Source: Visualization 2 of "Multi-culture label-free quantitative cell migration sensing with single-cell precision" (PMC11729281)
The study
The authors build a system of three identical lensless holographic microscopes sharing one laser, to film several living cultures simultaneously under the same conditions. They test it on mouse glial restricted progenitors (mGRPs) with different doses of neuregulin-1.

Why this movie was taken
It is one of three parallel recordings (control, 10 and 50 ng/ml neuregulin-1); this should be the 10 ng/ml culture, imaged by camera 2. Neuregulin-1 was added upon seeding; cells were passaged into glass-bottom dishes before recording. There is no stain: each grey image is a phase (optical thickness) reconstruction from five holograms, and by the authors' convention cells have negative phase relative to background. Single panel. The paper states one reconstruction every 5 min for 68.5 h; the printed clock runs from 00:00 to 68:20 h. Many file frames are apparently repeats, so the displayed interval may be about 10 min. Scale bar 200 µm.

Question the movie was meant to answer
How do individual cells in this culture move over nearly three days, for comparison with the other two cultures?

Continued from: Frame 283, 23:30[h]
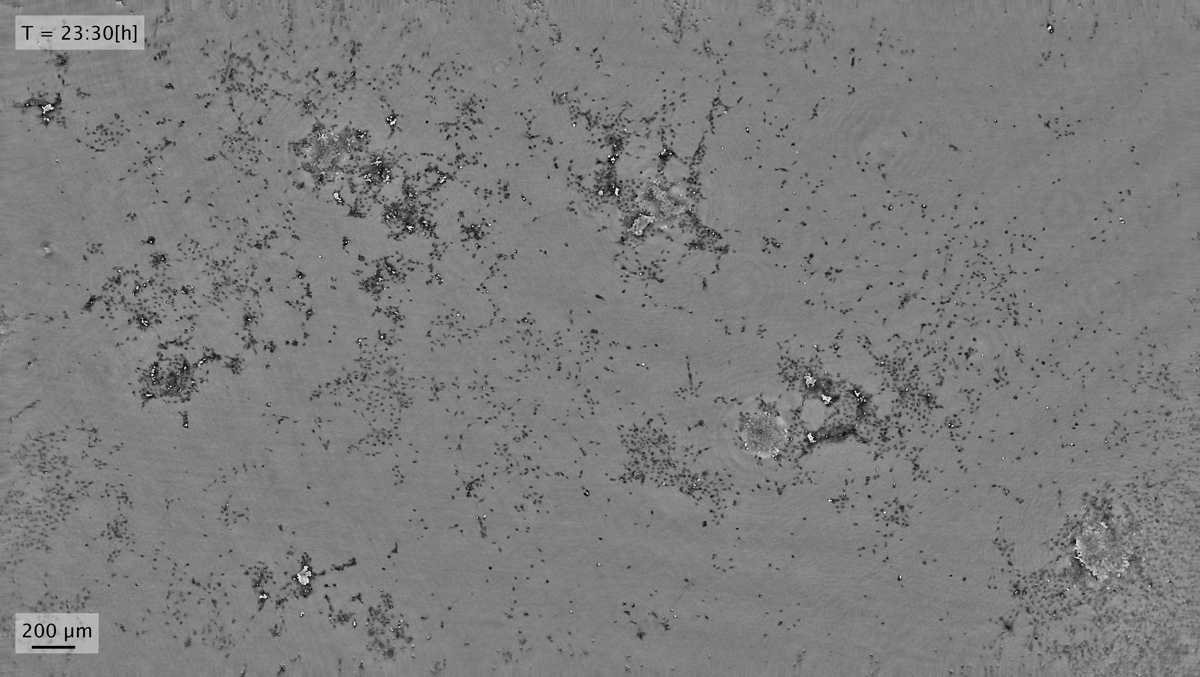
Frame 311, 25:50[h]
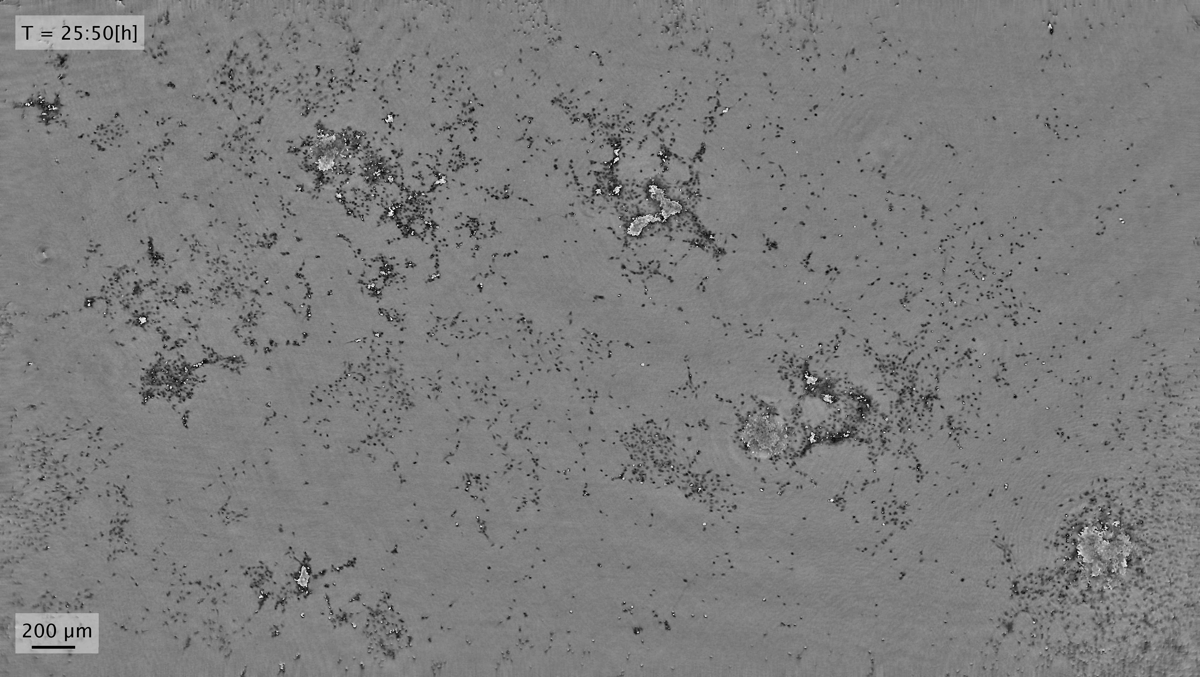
The culture is separating into two states: smaller clumps keep dispersing into individual cells, while the thickest cores consolidate. In the upper-left group, the opened beads do not re-form thick cores. They remain loose clusters of distinct dark cells, with short files trailing from their edges, so this spreading is lasting longer than the reversible episode before 18:00. Integrin grip and crawling probably now exceed cohesion there.

The largest bodies go the other way. The lobed body beside these beads regains a compact, wrapped core by about 24:40–25:50. In the upper-central core, from about 24:00 to 24:40 the lower lump enlarges and links to the mottled patch above, and by 25:50 they form one branched, sharply bounded mass. The upper lump's fading was therefore temporary, and fusion is again plausible, probably through cell–cell adhesion and actomyosin tension, though phase wrapping could exaggerate the join.

In the right-central cluster, the dark band becomes broader and more granular, probably as its cells loosen. The lower-right aggregate becomes more lobed but keeps its thick centre amid surrounding separate cells. Isolated progenitors also become more motile: about 7 µm per hour is now typical, against about 5 µm before 20:00, but they still change direction often and stay near where they were.

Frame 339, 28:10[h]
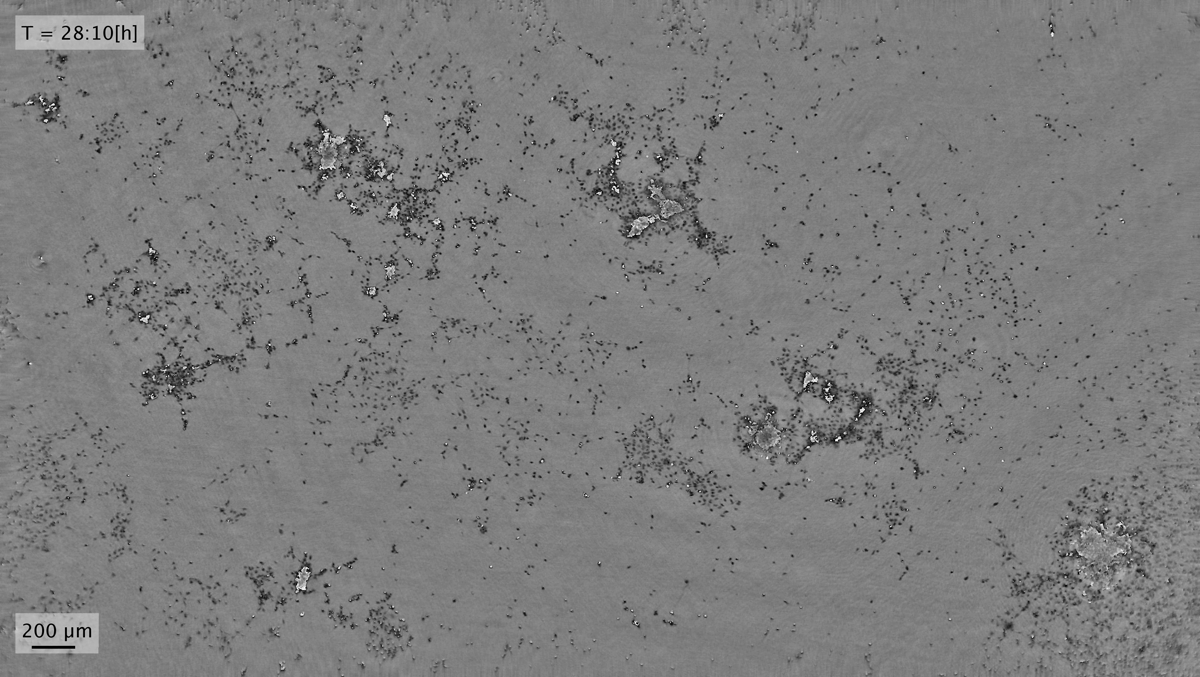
Cohesion is reasserting itself in the small upper-left clumps, so the lasting dispersal I described at 25:50 was premature. The low chain clump draws its loose dark cells into compact, thick cores by about 27:00, and several beads above it also regain cores that persist to 28:10. Actomyosin tension through cell–cell contacts is probably pulling cells back together, while short files at the edges stay attached. Wrapped phase may exaggerate the switch.

The right-central cluster loosens instead. Its dark band gradually breaks into smaller, thick-cored groups with gaps between them, probably because local contraction tears weak connections. The adjacent round body shrinks to a small irregular core ringed by distinct dark cells, most clearly after 27:20. Its margin cells are probably gripping the substrate and crawling out, so detachment of the whole body is now less likely.

The upper-central mass keeps its two lobes, but their connection narrows, leaving fusion incomplete. In open substrate to its right, one isolated progenitor brightens and rounds at about 27:10, elongates by 27:40 and is two equal bodies by about 28:00. This looks like a division, though a pair of overlapping cells parting could appear the same. Other scattered progenitors keep moving without gathering.

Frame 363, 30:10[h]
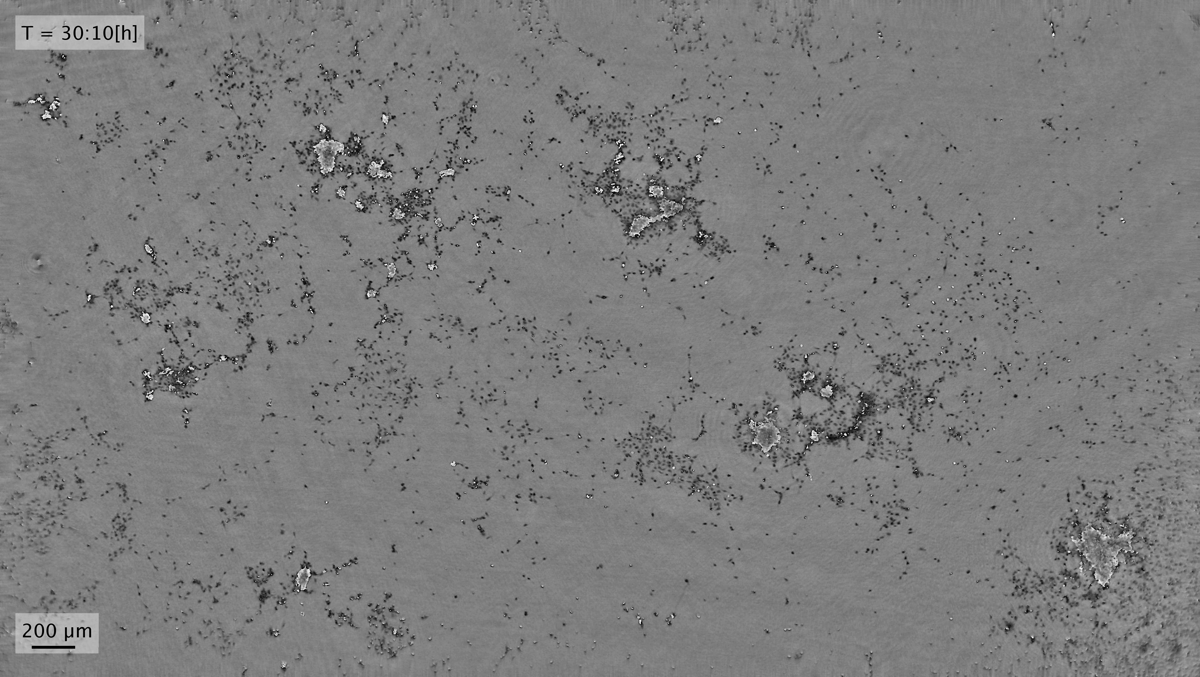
Cohesion is extending from the small clumps to most of the larger aggregates. In the upper-left group, the beads keep the cores they regained, the lobed body draws into a smoother, broad-topped mass, and its right-hand neighbour gathers a distinct core. Small, thick knots also appear at the edge of the packed left patch. Actomyosin tension through cell–cell contacts probably drives this gathering, while peripheral cells remain attached.

In the right-central cluster, the remaining upper strand rounds into separate compact lumps. Its adjacent round body regains a sharply bounded, angular core from about 29:10, so the loosening I described at 28:10 was largely temporary. The pointed outline probably reflects uneven pulling by anchored margin cells.

The upper-central lobes now form one elongated, branched mass with a small lump beside it, making fusion more plausible, though wrapped phase could exaggerate the join. The lower-right aggregate's core becomes more sharply outlined and branched. Scattered progenitors still shift only locally.

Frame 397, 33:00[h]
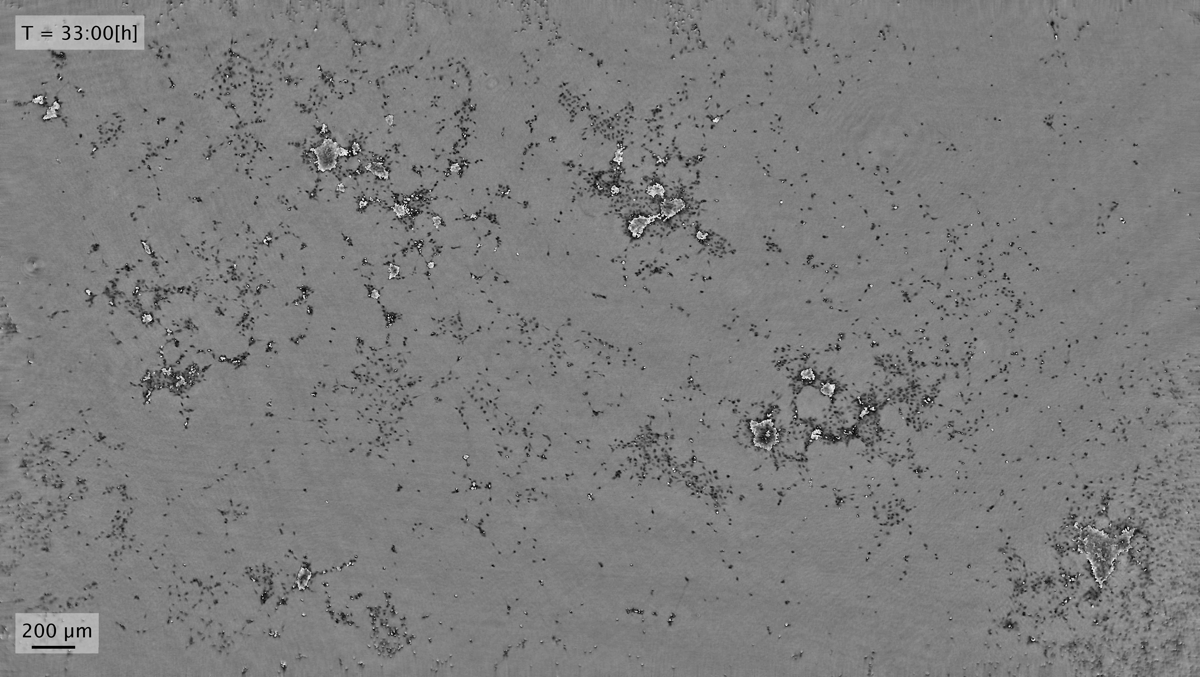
Cohesion keeps the upper hand as the progenitors gather into rounder, more separate aggregates. In the upper-central cluster, a thin upper strand draws into a compact body by about 31:40, and a loose group to the lower right gains a thick core over the same period. Both probably form as actomyosin tension pulls adherent cells inward faster than they can spread. The elongated mass loses its short branches and becomes two smooth lobes joined by a narrow neck. Fusion therefore remains incomplete, and I leaned too far toward it at 30:10.

In the right-central cluster, the angular body shrinks gradually into a tighter one; its pale centre turns dark, and a wrapped spot appears inside by 33:00. With cells negative in phase, that sequence fits a body growing taller as it draws in, so cells are probably piling up rather than leaving. The dark band beside it thins into strands and knots around smooth, open gaps, as a cell network under tension would. The lower-right core also fills out into a smoother wedge. Scattered progenitors still move locally, without visible recruitment into these masses from a distance.

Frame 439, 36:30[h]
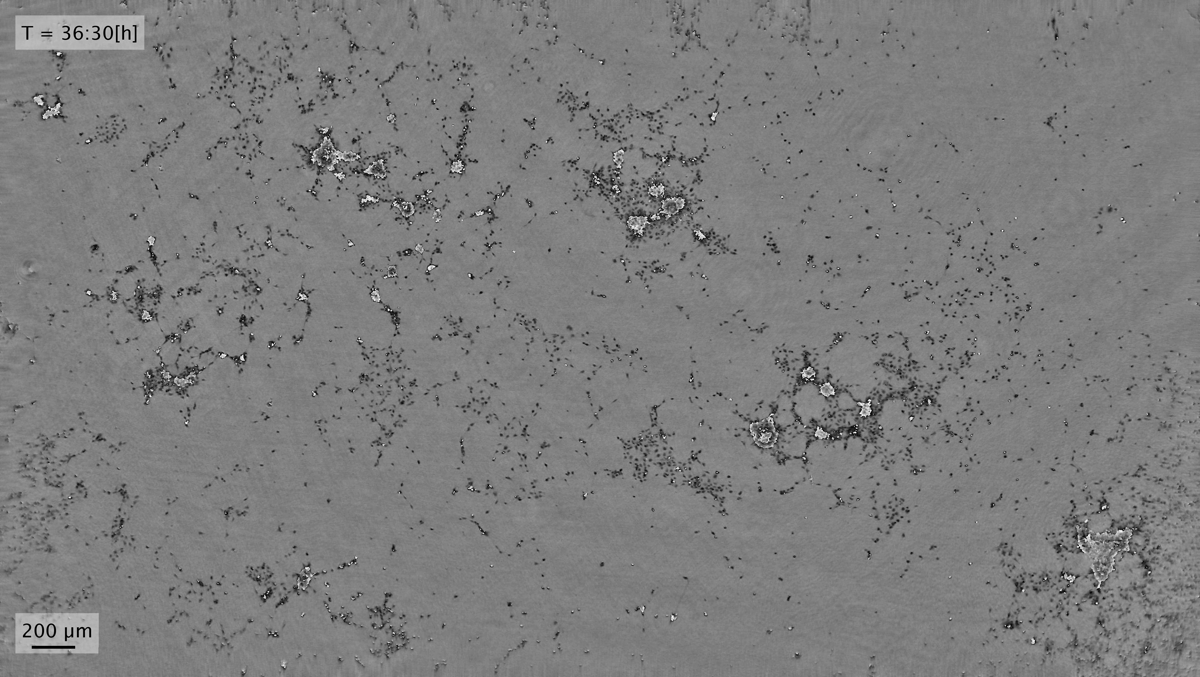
The progenitors are reorganising into compact nodes joined by files of cells, as a cohesive population does when tension draws cells together between anchored points. In the right-central cluster, the dark band thins and gathers into knots, leaving rounded lumps linked by narrow strands around a clearer, wider gap. In the upper-left group, the low chain clump and the bead above it become one continuous strand by about 34:40. A file also lines up above the bead at the group's right edge, and the packed left patch sends out arched strands. Cells probably align by pulling on neighbours and following them; glial precursors can migrate in chains elsewhere, but directed travel is not resolved here.

The largest bodies do not behave alike. The upper-left lobed mass keeps a compact outline while its pale centre darkens and a second wrapped contour breaks up its interior, mostly after 34:40. That ragged, mottled look therefore fits thickening better than spreading, and a short arm now reaches toward its right-hand neighbour. The lower-right wedge becomes patchier; spreading or wrapped phase could explain it. The upper-central lobes round up as their neck is pinched to a few small beads between them, so fusion is still failing to complete.

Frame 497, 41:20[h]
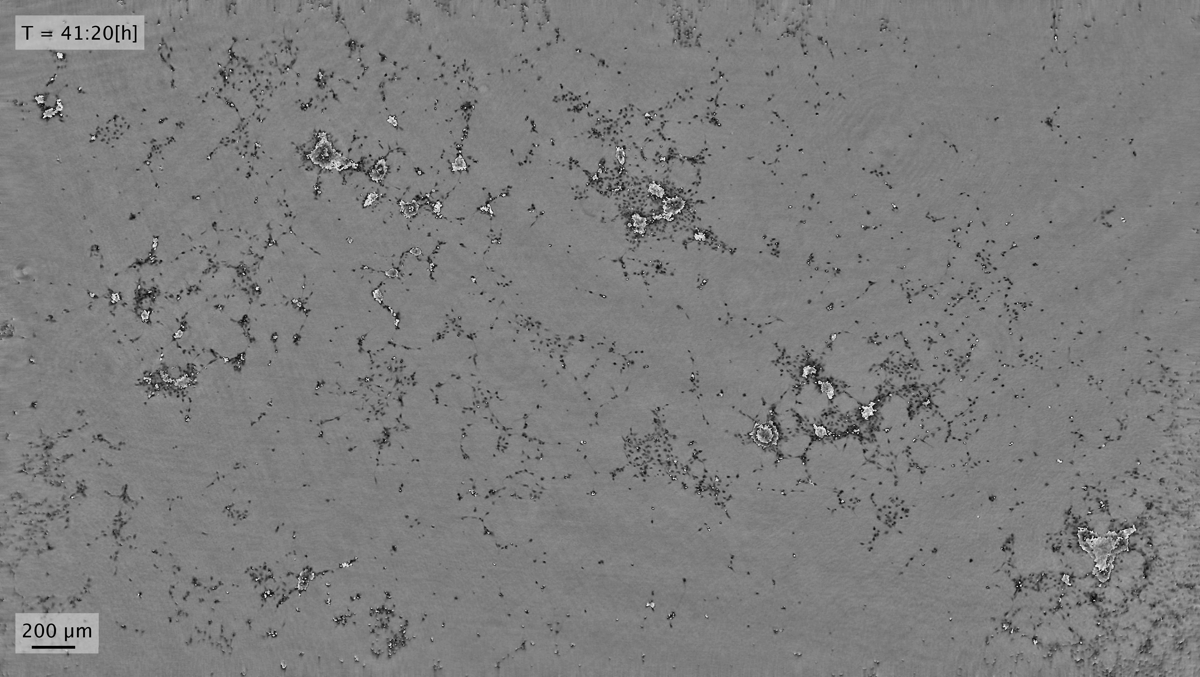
Cohesion strengthens again without gathering the progenitors into one mass: nodes tighten where they stand while attached files keep them spaced apart. In the upper-left group, the lobed body changes from ragged to rounder and joins its right-hand neighbour only by a narrow bridge. A flat, dark-edged piece below them condenses by about 38:00–39:00 and stays compact. The bead's tail lower in the old chain likewise gains thick cores by 39:00, becoming a curved strand. Actomyosin tension is probably pulling cells into these nodes while integrin-anchored cells at the ends resist, although wrapped phase can exaggerate thickening.

The lower-right aggregate recovers a sharply bounded, three-pronged core after 39:40, so its patchiness at 36:30 was temporary. The left patch's arched strands also did not last; most of its lower part is now a compact, elongated mass.

The right-central knots keep their open gap as the leftmost body rounds up. The upper-central lumps persist, and scattered progenitors move only locally, without resolvable division.

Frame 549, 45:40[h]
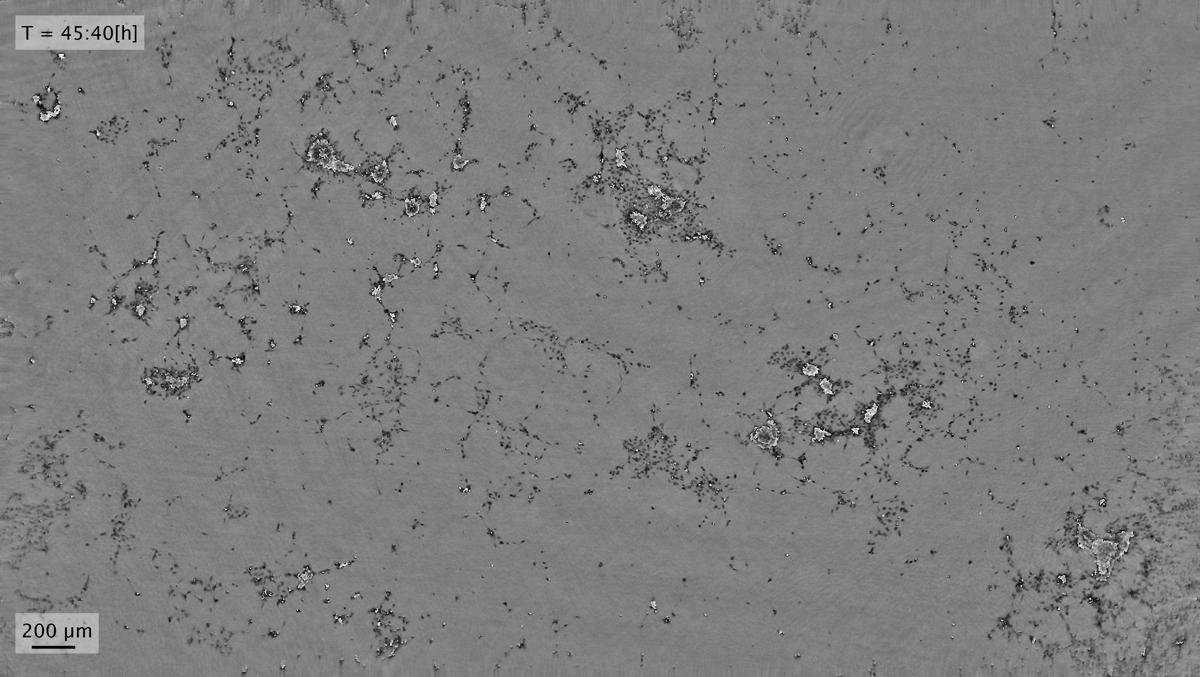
The scattered progenitors are arranging themselves into a sparse network. In the loose patches below the upper-left group, cells that sat as irregular scatter line up by about 42:40–43:30 into narrow, arched files around open substrate, and much of that pattern remains at 45:40. Elongated cells are probably joining through processes and following neighbours, with contact tension smoothing the files into arcs. Faint diffraction rings nearby mean the cell bodies, not the fine lines between them, are the reliable evidence. This strengthens the chain idea from 36:30, although net travel along a file is still not resolved.

Among the nodes, cohesion is uneven. The curved strand of the old chain gathers into a thicker, angular upper node with a narrow, dark tail, and the small body at the group's right becomes compact. The left patch's elongated mass instead breaks into separate dark cells, so its condensation at 41:20 was temporary. The right-central gap and three-pronged lower-right core persist.

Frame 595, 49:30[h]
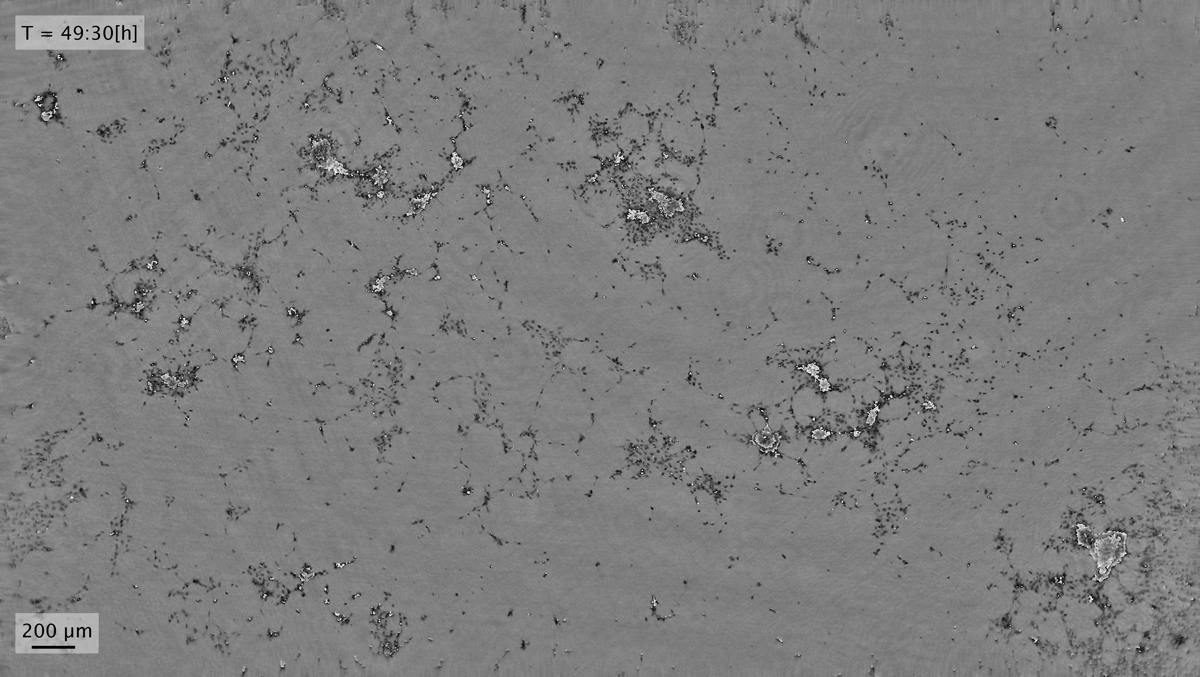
Neighbouring nodes are now merging along shared lines of tension, while small clumps extend new files into open substrate. In the upper-left group, the paired beads close their gap by about 47:00–47:40. They then stretch into one oblique strand pointing toward the bead at the foot of the vertical file, nearly reaching it by 49:30. Cell–cell adhesion probably joins the beads, and anchored cells at each end keep the product elongated. Two right-central knots likewise become one long body, although wrapped phase could exaggerate either join.

The small body to the right of the strand, compact at 45:40, loosens from about 47:40 as a thin file of cells lines up below it. Its cells are probably crawling out in contact with one another, which supports chain-like dispersal without proving directed travel.

The arched network is less stable than I implied: its upper diagonal file thins into short groups, while the arcs below it partly persist. The lower-right core loses its clear three prongs and becomes a broader wedge with a side lobe.

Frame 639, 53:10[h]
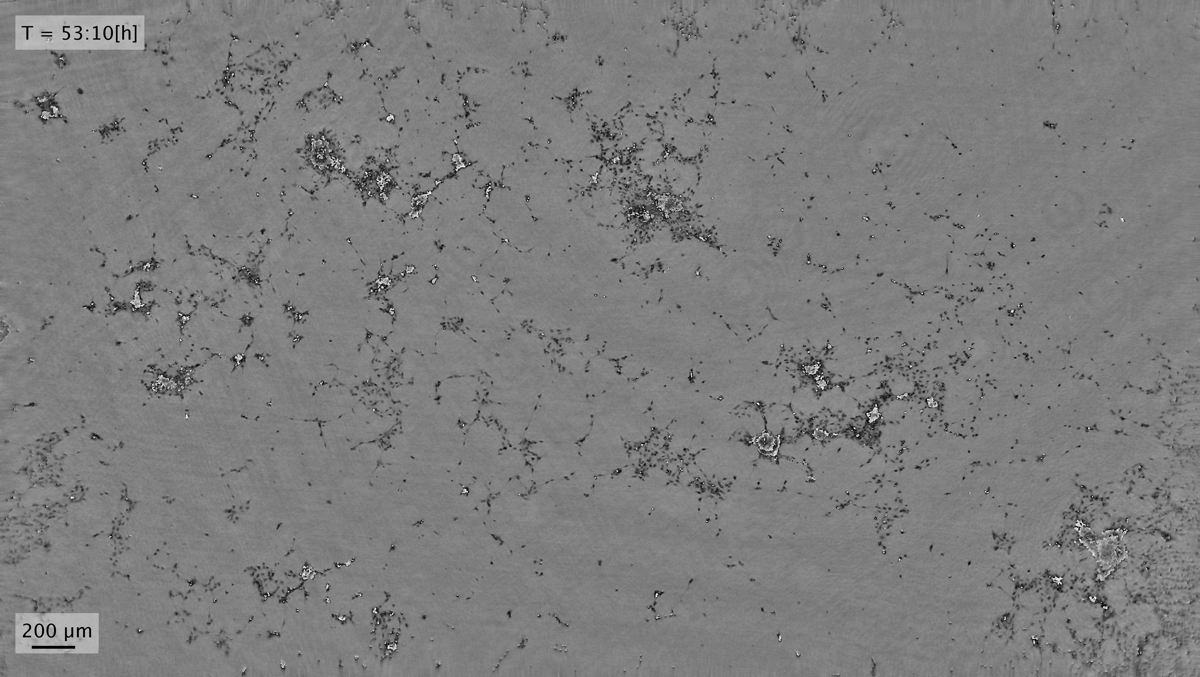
The largest aggregates are loosening while smaller nodes stay under tension, so cohesion now differs by cluster. In the upper-central cluster, the two thick lumps persist to about 51:20, then the lower one loses its phase-wrapped core and becomes a mottled patch of dark cells, while the upper one shrinks to a ragged, paler core by 53:10. The progenitors there are probably flattening and regaining integrin grip, although falling height alone could change the wrapping. The lower-right wedge also takes on a patchier outline, and the long right-central body turns ragged as dark cells appear around it, so the knot merger I described at 49:30 did not yield a compact mass.

In the upper-left group, the oblique strand connects to the bead at the foot of the vertical file early in the interval and keeps that narrow link. Anchored ends probably hold it taut and stop it rounding up. Dark cells also bridge the lower right-central knots, partly restoring the band. The file below the small body breaks up, which weakens the case for sustained chain-like dispersal. Scattered cells move only locally.

